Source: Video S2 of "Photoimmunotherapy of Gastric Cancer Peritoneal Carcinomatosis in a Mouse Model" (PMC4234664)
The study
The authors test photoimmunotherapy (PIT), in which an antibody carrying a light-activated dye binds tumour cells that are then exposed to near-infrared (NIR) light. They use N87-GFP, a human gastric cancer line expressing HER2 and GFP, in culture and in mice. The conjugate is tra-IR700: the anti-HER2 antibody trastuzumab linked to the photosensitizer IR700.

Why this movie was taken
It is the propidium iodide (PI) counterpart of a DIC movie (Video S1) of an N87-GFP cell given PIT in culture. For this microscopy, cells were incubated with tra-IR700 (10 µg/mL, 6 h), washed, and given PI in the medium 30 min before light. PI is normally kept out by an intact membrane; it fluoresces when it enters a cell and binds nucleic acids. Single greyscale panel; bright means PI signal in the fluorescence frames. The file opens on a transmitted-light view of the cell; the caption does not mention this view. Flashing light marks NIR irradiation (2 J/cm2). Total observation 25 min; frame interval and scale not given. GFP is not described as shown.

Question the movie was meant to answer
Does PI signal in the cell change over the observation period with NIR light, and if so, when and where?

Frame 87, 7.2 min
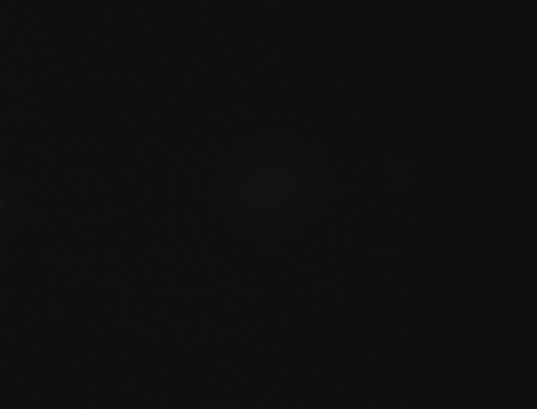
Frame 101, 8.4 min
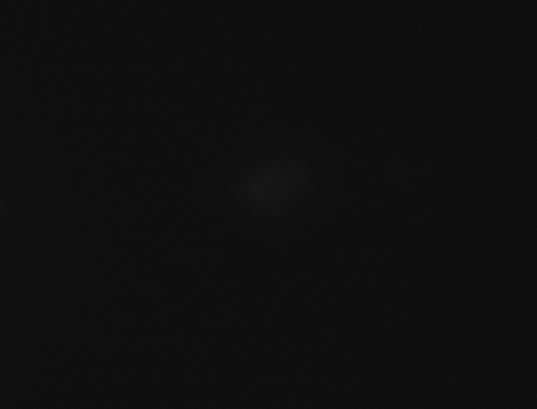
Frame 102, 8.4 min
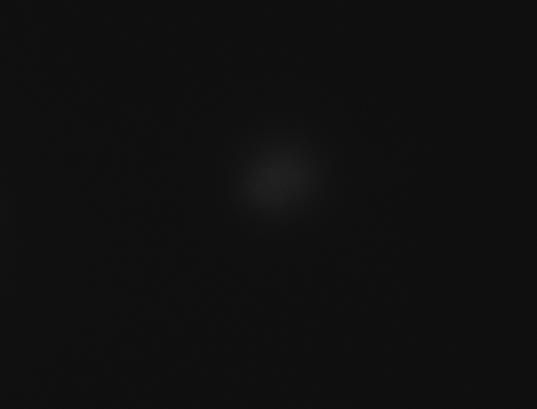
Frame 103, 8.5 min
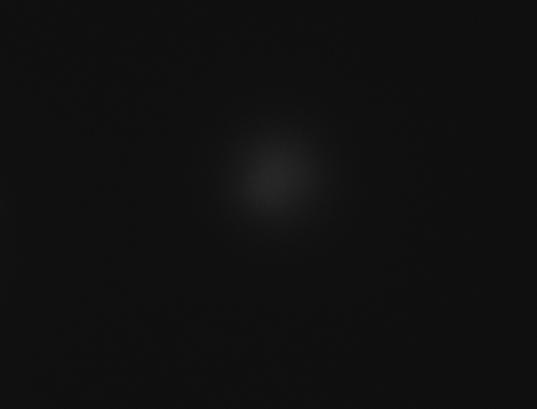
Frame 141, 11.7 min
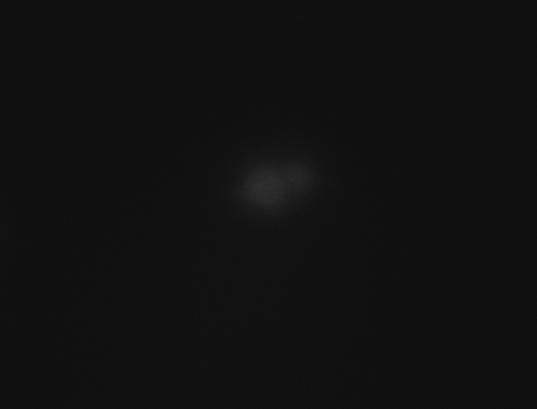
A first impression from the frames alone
PI entry has two stages: minutes of slow leak, then an abrupt burst within about two frame intervals. The frames show a faint signal at the cell that climbs slowly. Total signal then rises about 2.5-fold between frames 101 and 102, and by about two-thirds more by frame 103. The haze at the field edge does not step up with it, which argues against a lamp or exposure change. Swelling followed by rupture is established for PIT. The inference is that many small lesions first admit a trickle of PI while osmotic load builds, and the membrane then fails mechanically at a threshold. Endpoint PI counts would score both stages as simply PI-positive, and the background does not describe a leak plateau with a sharp transition.

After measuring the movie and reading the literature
Dying cell's sudden glow is mostly spilled contents
In the one cell filmed, a dye that marks broken membranes brightens slowly for minutes after light treatment, then jumps within seconds, and most of that jump soon lies outside the cell as a spreading, drifting cloud, while the nucleus fills more slowly.

Limits first: one cell, one burst, one propidium movie. There is no no-light movie, RNA marker or osmoprotectant, so cause and cloud identity are untested.

A gastric cancer cell carrying light-activated antibody is flashed with near-infrared light at frames 5-6. The first reader saw faint dye signal climb and then jump, and read the jump as dye bursting into the cell. The jump is real. Signal at the cell becomes measurable at about frame 30 and rises ever faster to frame 101. Two steps then follow, each over 100 times the usual variation, while the far edge stays flat.

But much of the new light is not in the cell. It is a round haze that widens, drifts down-left and fades, leaving a faint two-lobed cell. Its squared width grows linearly with time. Beyond twice the cell's radius lies 47% of the added light at frame 102, 63% at 104 and 74% at 112, against 9-17% for later nuclear brightening. Total signal rises about five-fold, so this is not visible dye being moved about. The best reading is sudden membrane failure with spill of contents that become propidium-fluorescent; RNA is likely but unproven.

Some measurements go the other way. In the first one or two frames about half the light could still be in or over the cell, so a brief internal flash is possible. The nucleus does step up, and its gain per frame rises 2.6-fold after the break, so entry is part of the event. A fit giving 91-99% to the cloud depends on its template and is not relied on. More than half of the faint pre-burst glow also lies outside the cell, at the limit of the black-clipped display, which weakens the idea of a slow leak into the cell.

Video S1, a different cell without propidium, shows blebs and an abrupt change at frames 94-95, a similar delay. An equally abrupt change at frame 23 makes this weak support.

The source paper says swelling, blebs and sudden rupture extrude cytoplasm, and Fig. 1B shows before-and-after stills, but no propidium time course. Ogawa 2017 already reports swelling, rupture, GFP release and dextran protection, and staged permeabilisation is known in ferroptosis. What remains is modest: possible propidium signal before rupture, and a caution that whole-field propidium at rupture measures spill as well as nuclear staining.

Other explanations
(1) Burst of PI ENTRY alone (first reader): against, most added light is outside twice the cell radius by frame 104 and drifts away; for, nuclear contrast steps up and its growth rate rises 2.6-fold after the break. As sole account about 6%; as a minor component, shown. (2) In-cell flash at 102-103, then spill: not separable at this frame rate; about 30%, compatible with the best explanation. (3) Lamp, gain or exposure: edge flat at 101-103; <1%. (4) Focus change: would not raise the total about 5-fold or make the blur drift off a cell that stays put; about 2%. (5) GFP bleed-through: Fig. 1B shows GFP before light while this channel is black at frames 2-4; about 3%. (6) Passing out-of-focus object: haze starts on the cell and widens; about 2%. (7) Osmotic rupture against other membrane failure: untested here; published dextran result favours an osmotic part in 3T3-HER2 cells. (8) Faint pre-burst rise is not a PIT leak but ordinary weak uptake, haze or clipping: more than half of it lies outside the cell and there is no no-light movie; about 45%.

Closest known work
Nearest: PMC5354669 (Ogawa 2017, opened): tra-IR700 PIT on 3T3-HER2; swelling, blebs, rupture, GFP release, then calcein loss and EthD-1 entry over minutes; 50 mM dextran prevents swelling. Same: staged damage, sudden rupture, efflux. Differs: says the early stage passes water but not larger or charged molecules; no cloud of impermeant nucleic-acid dye in the passages read. Left as new: a possible faint PI signal before rupture, and the location of the PI flash outside the cell, each in one cell. Others: PMC5732807 (opened in part), swelling, blebs and peripheral rupture by phase imaging; PMC10987646 (opened in part), PI uptake before complete rupture in ferroptosis, the general two-stage scheme; PMC10657445 (opened in part), swelling, NINJ1 and PEG osmoprotection; PMC13184561 (opened in part), most HSC3 cells dead within 5 min of PIT; PMC10288265 (opened in part), PI kinetics in ordinary PDT; PMC6482146 (not opened, abstract only), PI stains extracellular nucleic acids in bacterial biofilm.

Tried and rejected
Lamp or gain, focus, GFP redistribution and passing debris, as above. First edge and ring masks were centred about 40 px off the cell; step rechecked with the right centre. Single-Gaussian fits fail after frame 124 (they lock onto the nucleus), so spread uses 103-123 outside the cell. The two-part fit's 91-99% was demoted after check: its injection control reused its own template, so it cannot rule out cytoplasmic filling; model-free fractions were run instead. Automated bleb tracing in Video S1 failed and was dropped. The claim that the DIC change at 94-95 is the largest was dropped: frame 23 is as large. A search for a PI cloud at lysis found none, but it covers titles and abstracts only.

